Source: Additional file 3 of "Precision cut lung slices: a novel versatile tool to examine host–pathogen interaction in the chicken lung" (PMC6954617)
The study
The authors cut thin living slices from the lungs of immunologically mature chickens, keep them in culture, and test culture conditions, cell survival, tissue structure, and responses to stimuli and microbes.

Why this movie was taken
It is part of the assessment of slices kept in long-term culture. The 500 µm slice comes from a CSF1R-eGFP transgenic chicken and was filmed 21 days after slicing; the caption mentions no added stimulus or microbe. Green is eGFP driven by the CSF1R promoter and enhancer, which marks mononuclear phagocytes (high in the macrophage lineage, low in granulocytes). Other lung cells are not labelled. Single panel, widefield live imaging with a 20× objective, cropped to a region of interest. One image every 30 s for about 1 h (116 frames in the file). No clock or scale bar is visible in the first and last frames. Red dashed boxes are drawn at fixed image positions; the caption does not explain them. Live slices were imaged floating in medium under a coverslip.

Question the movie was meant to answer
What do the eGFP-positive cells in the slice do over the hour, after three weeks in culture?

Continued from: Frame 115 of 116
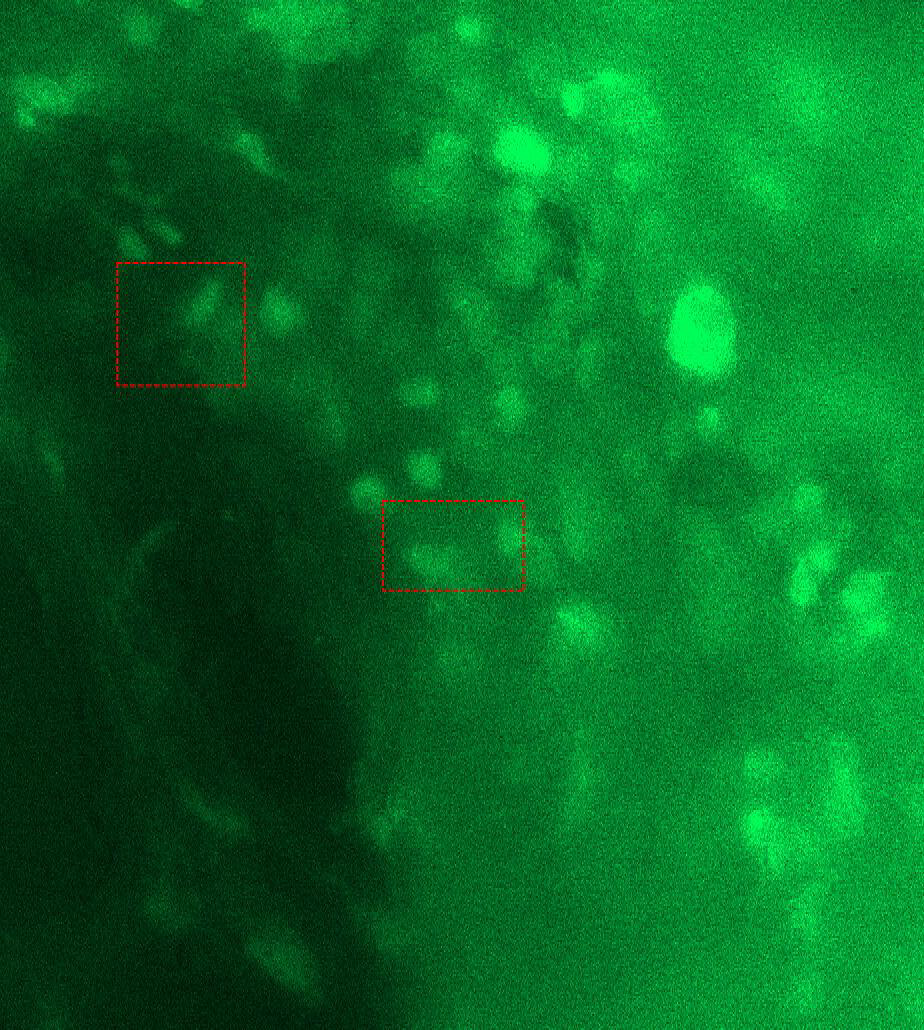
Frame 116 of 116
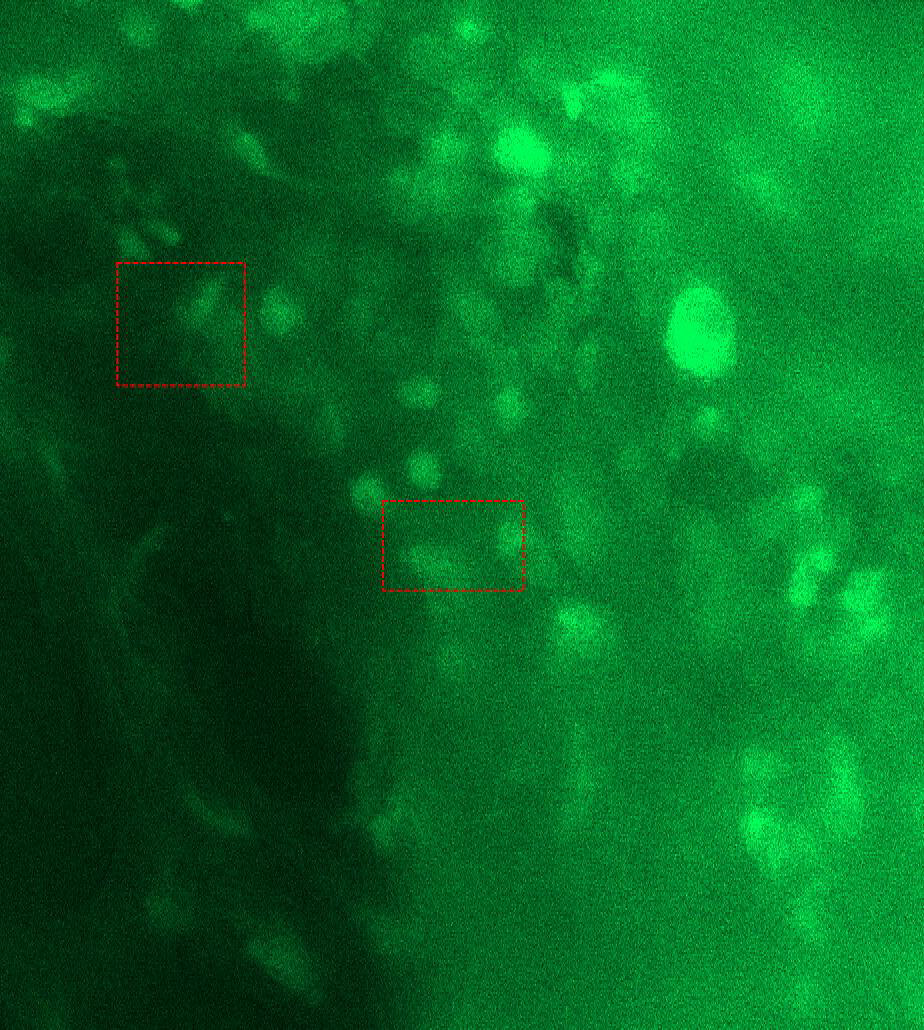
The macrophage-lineage cells make no clear move in these last 30 seconds. Focus seems to have shifted again: a spindle-shaped phagocyte above the boxes shows a long, thin tail toward the tissue, while the process beyond the two separated bodies blurs, so its link to the rod-like cell stays unproven. In the tissue-side box, the crosswise cell's two lobes blend into one slanting shape, which slightly favours a single cell, though blur could merge two. The giant cell's dim upper patch shows clearly as overall brightness falls, within the same outline.

Across the hour, most phagocytes kept their places, some reshaped over minutes, and a few travelled two or more cell diameters past neighbours that stayed still, probably through actin-driven protrusion and actomyosin retraction. At least some cells therefore remain alive, able to probe and able to crawl after three weeks without circulation. No target uptake was visible, so the movie supports motility but does not test phagocytosis.

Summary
In the chicken lung, mononuclear phagocytes survey tissue by pushing out actin-rich protrusions and withdrawing them with actomyosin. CSF1R signalling controls their proliferation and differentiation in birds (PMC4369834), and the reporter marks the lineage without separating macrophages from dendritic cells (PMC6389226). After 21 days without circulation, the slice still holds many labelled cells that persisted or arose locally.

Over about 57.5 minutes the slice drifted by about three cell diameters, fastest in the first 20 minutes, and most cells kept their places within it. Some reshaped. In the tissue-side box, one phagocyte went from compact (0 min) to column-like (10.5 min), shifted nearly one cell diameter toward two rounded neighbours as an inverted V (18 min), compacted (25 min), flattened crosswise (34 min) and settled back. A few migrated: a compact oval cell crept nearly two diameters, mainly between 15 and 50 min; two cells deep below that box crawled about two diameters or more, one reaching a large rounded cell by 41 min; a slender cell slid at least three diameters along the dark zone's strand. Above the nearly empty box, a forked structure resolved into two bodies by 34 min. The giant cell kept its place. Actin and myosin were not imaged, so their roles are inferred.

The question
The movie answers most of it. After three weeks, many eGFP-positive cells stay put, some reshape over minutes and a minority crawl, so at least some are alive and motile. Frames 1, 22, 37, 51 and 69 show the reshaping in the tissue-side box; frames 37, 69 and 84 show the deep crawlers, and frames 37, 69 and 99 the oval cell. Neighbours shared the drift but not these movements. The phagocyte in the nearly empty box was carried in from its edge: its displacement nearly matches the giant cell's. Travel was slow; if rounded cells are about 10 µm wide, the oval cell averaged about half a micrometre per minute, below the 2 to 4 µm/min reported for macrophages and slow monocytes in mouse lung explants (PMC4521583). There is no scale bar, so this is rough. Division and uptake were not seen. Focus shifts leave individual protrusions uncertain, and still cells could be resting or dying.

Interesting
1. Neighbouring phagocytes differed: rounded cells beside the tissue-side box barely changed while the cell next to them reshaped, shifted and returned, and the oval cell migrated past still neighbours. They could be different subsets, differently attached, or unhealthy. I am confident of the contrast, not its cause. Test with a viability dye, subset markers and confocal tracking.

2. The giant cell kept its size, anchorage and dim patch throughout; the patch was hidden only when the image saturated. It could be a multinucleated or vacuole-loaded macrophage, perhaps after clearing dead cells, or a cluster. The stability is clear; its identity is a guess. Test with nuclear, membrane and lysosomal dyes in confocal stacks, comparing fresh and 21-day slices.

3. Some cells seem to follow lines or processes. One slid along the dark zone's strand, and a small beaded cell drew its body along its own process until it lay against that strand. They might be using a tissue surface as a track. I am fairly sure of the displacement until about 28 min, less sure that the strand cell's later bright end is the same cell. Test with drift-corrected z-stacks, epithelial and matrix labels and an actin inhibitor.

